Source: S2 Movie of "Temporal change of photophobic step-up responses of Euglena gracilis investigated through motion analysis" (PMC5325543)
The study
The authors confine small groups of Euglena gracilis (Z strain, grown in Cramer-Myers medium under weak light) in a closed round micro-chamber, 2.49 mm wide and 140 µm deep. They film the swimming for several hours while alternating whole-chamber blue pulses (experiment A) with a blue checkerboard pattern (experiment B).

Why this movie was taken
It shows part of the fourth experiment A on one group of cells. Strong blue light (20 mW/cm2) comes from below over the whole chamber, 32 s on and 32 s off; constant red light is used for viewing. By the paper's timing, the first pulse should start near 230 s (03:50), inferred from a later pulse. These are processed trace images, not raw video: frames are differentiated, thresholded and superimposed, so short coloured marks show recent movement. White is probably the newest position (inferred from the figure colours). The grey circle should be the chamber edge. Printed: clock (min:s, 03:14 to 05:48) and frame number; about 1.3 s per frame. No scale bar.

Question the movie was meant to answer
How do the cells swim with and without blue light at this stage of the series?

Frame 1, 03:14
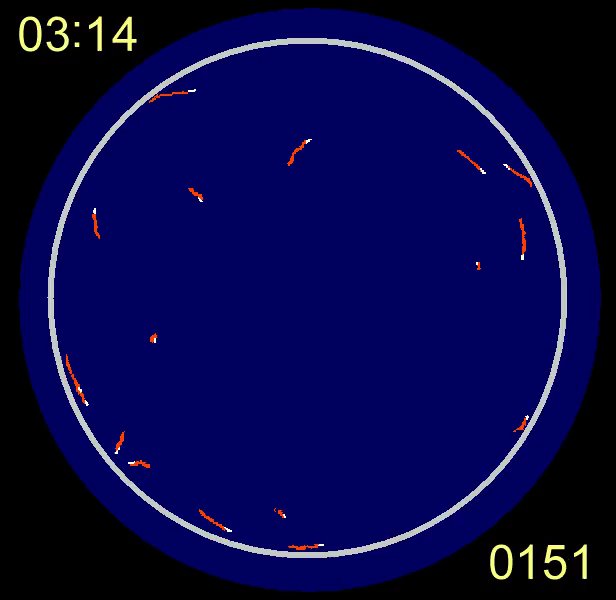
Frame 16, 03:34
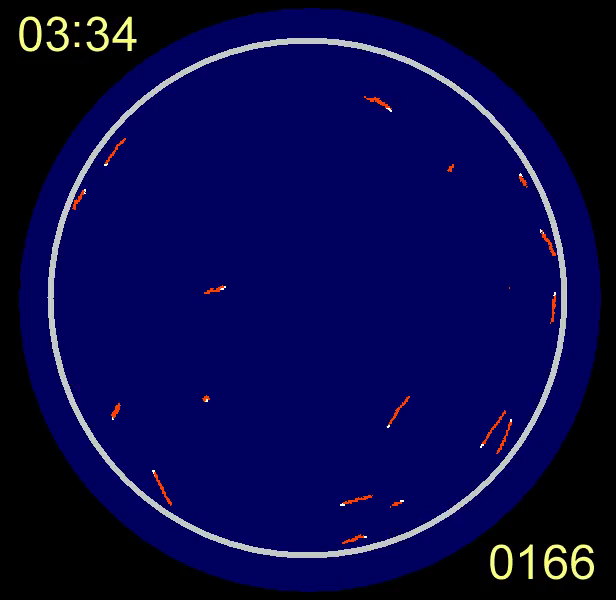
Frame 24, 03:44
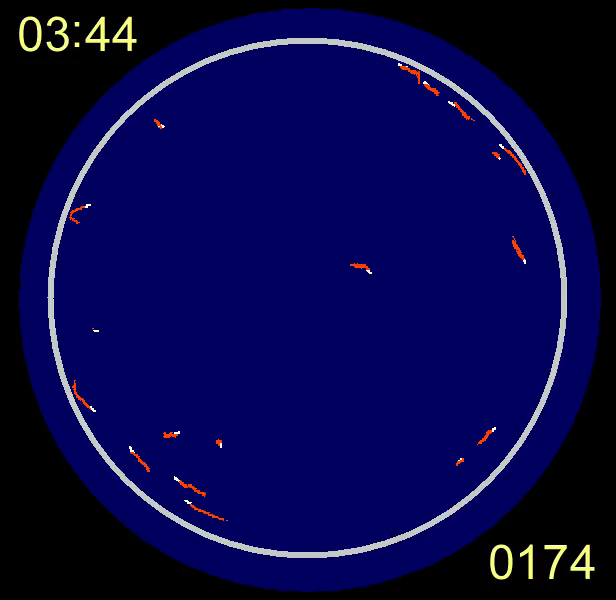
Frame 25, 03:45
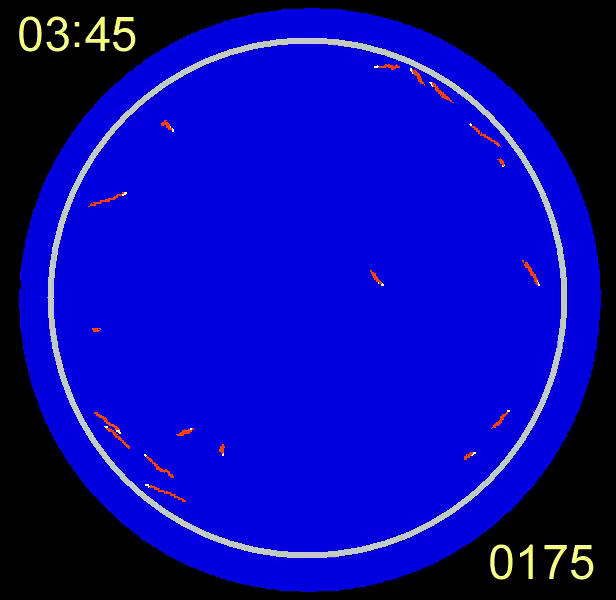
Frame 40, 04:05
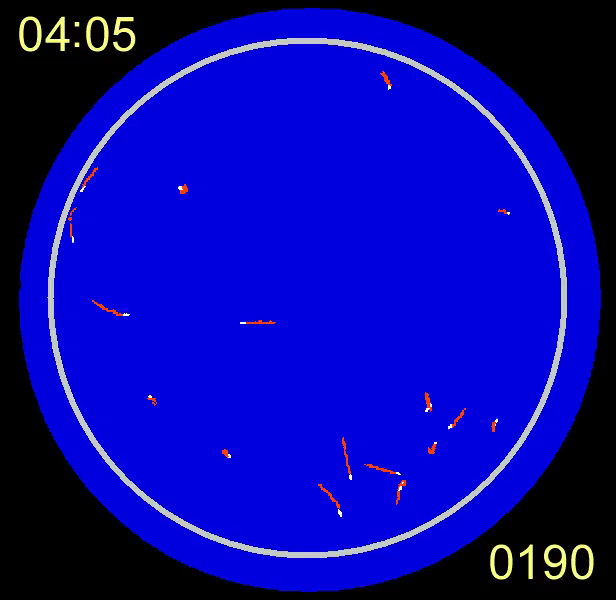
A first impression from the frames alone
Cells that are slow in the dark seem to be the ones that stay arrested in blue, while fast cruisers adapt within seconds. Seen: four cells making short traces in the dark baseline (rough contact-sheet estimates 20-40 µm/s, taking the ring as 2.49 mm) lose about half or more of their net progress for much of the first pulse. The lower-left cell goes from about 20 to 1-3 µm/s, the upper-right from about 25 to 12, the lower-right from about 37 to 16, and the upper-left from about 39 to 19. Over the same pulse, cells cruising at 110-160 µm/s cross the chamber almost straight. In the second pulse, two near-stationary lower-left cells later prove to be slow straight swimmers in darkness (about 40-60 µm/s), and an intermediate cell (about 75 µm/s) becomes a local turner. The notes treat response differences as unexplained individuality; here baseline speed may predict them. Inference: one physiological state, such as a weaker beat, higher resting cAMP, cell-cycle stage or less adaptation over the series, could set both cruising speed and how long the step-up beat persists. A slow cell may lack the thrust to escape the turning beat. Few cells, and identities were linked across sampled frames.

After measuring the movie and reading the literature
Slow Euglena falter in blue; fast ones recover
In one group of about 17 Euglena, cells that swam slowly in the dark usually lost much of their forward progress early in a strong blue pulse while most fast swimmers recovered within about four seconds, a link between speed and response that the source paper already plots and discusses.

The first reader proposed that Euglena cells slow in the dark are the ones that stay stalled in strong blue light. The part that fails comes first. From about 17 s into a pulse, dark speed no longer predicted the response in the cells I could follow (9 and 7 of 17; rho 0.10 and 0.00). In each pulse 6 of 7 slow cells made at least one run near their dark speed. So 'stay arrested' is not confirmed as a rule.

The early difference does hold. I tracked newest-position marks through all frames and checked identities at both onsets by eye. About 3-17 s after onset, net progress fell below half of the dark value in 5 of 7 slow cells and 1 of 10 fast cells in pulse 1, and in 4 of 7 and 1 of 10 in pulse 2. Dark speed correlated with the net blue/dark ratio at 0.62 and 0.61. Fast cells do respond, with a brief dip; 8 of 10 and 7 of 10 were back to 80% within about 4 s, against 1 of 7 slow cells each time. Restricting to the chamber interior keeps the relation (0.73 and 0.75), so wall guidance is not the cause.

Weak points remain. Uncurated tracks showed no relation. Reversing two ambiguous pairs of cells lowers the correlations to 0.41 and 0.53. Step speed shows little in pulse 2. There is no trend inside the slow or the fast class, and two of ten alternative speed cuts miss significance. It is one group of cells, filmed twice.

The first-cycle movie is the contrast: 11 of 11 tracked cells in each pulse arrest at dark speeds of 72-126 µm/s, and those followed late are still down. So speed by itself does not protect a cell, which counts against simple lack of thrust.

The source paper already reports the link. Fig 6b plots speed in blue against speed without light for each cell of this fourth series at a later pulse; the text calls it strong and the conclusion repeats it. The authors explain it by metabolic status, with group-level support from red-light-only and rich-medium tests. The reader's premise that the differences are unexplained individuality is therefore wrong, and the common-state idea is essentially theirs. Cause is untested in single cells, and nothing here bears on cAMP or cell cycle.

What remains is the early recovery time by speed class, in one group. The searches found no other paper with it. It is a partly correct observation whose core is already in the source paper.

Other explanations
Mechanism rivals (share of cause): 1) Too little thrust to leave the turning beat, about 10%. Against: in S1, cells at 100-126 µm/s all arrest and the followed ones stay down late, so speed alone does not protect. 2) Per-cell photoreceptor or cAMP level, about 20%, unmeasured; the paper's 10-30% higher PAC expression in the more tolerant rich-medium cells argues against receptor amount alone. 3) Another shared state (age, cell cycle, partial sickness), about 20%; the paper excluded under 10% of cells that stopped or rotated only in blue, and the lower-left cell (23 µm/s) might be such a cell, but 5 of 7 slow cells lost over half in pulse 1.
Non-biological rivals: 4) Identity errors or marker jitter as the whole cause, about 12%. For: automatic links show no ratio relation; curation partly used speed continuity; reversing pairs weakens it to 0.41 and 0.53. Against: dropping those pairs leaves 0.61 and 0.66. 5) Wall guidance keeping fast cells straight, about 3%. Tested: interior-only stretches give rho 0.73 and 0.75; time near the wall relates only weakly to the ratio (rho 0.34, p = 0.18; 0.44, p = 0.08).

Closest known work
Nearest: PMC5325543, the source paper (opened): same series and same relation in Fig 6b. What is left as new is only pulses 1-2 and the early recovery-time difference by speed class. PMC9986316 (opened, passages): speed and curvature in steady light patterns, no per-cell dark speed against step-up response. PMC11588070 (opened, passages): two beating states and adapting step responses; no baseline-speed predictor in passages read. PMC13024336 (search opening only): light-induced cAMP rise in Euglena and its photoactivated cyclases. PMC5199022, PMC10063821 (search openings only): population flux and bioconvection.

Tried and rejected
Head detection failed at first through a masking error, fixed in a check. A first linker returned nothing, probably a timeout. Automatic tracks were not trusted for the ratio test: they showed no relation and had visible swaps. Whole-pulse persistence was tested late and came out against the claim (n=9 and 7). A wall-only explanation was tested and did not account for it. Other speed cuts were tested; two of ten missed p = 0.05. Not possible here: other groups of cells, pulses 3-15 of this series, cell length, beat, cAMP or metabolic measurements.

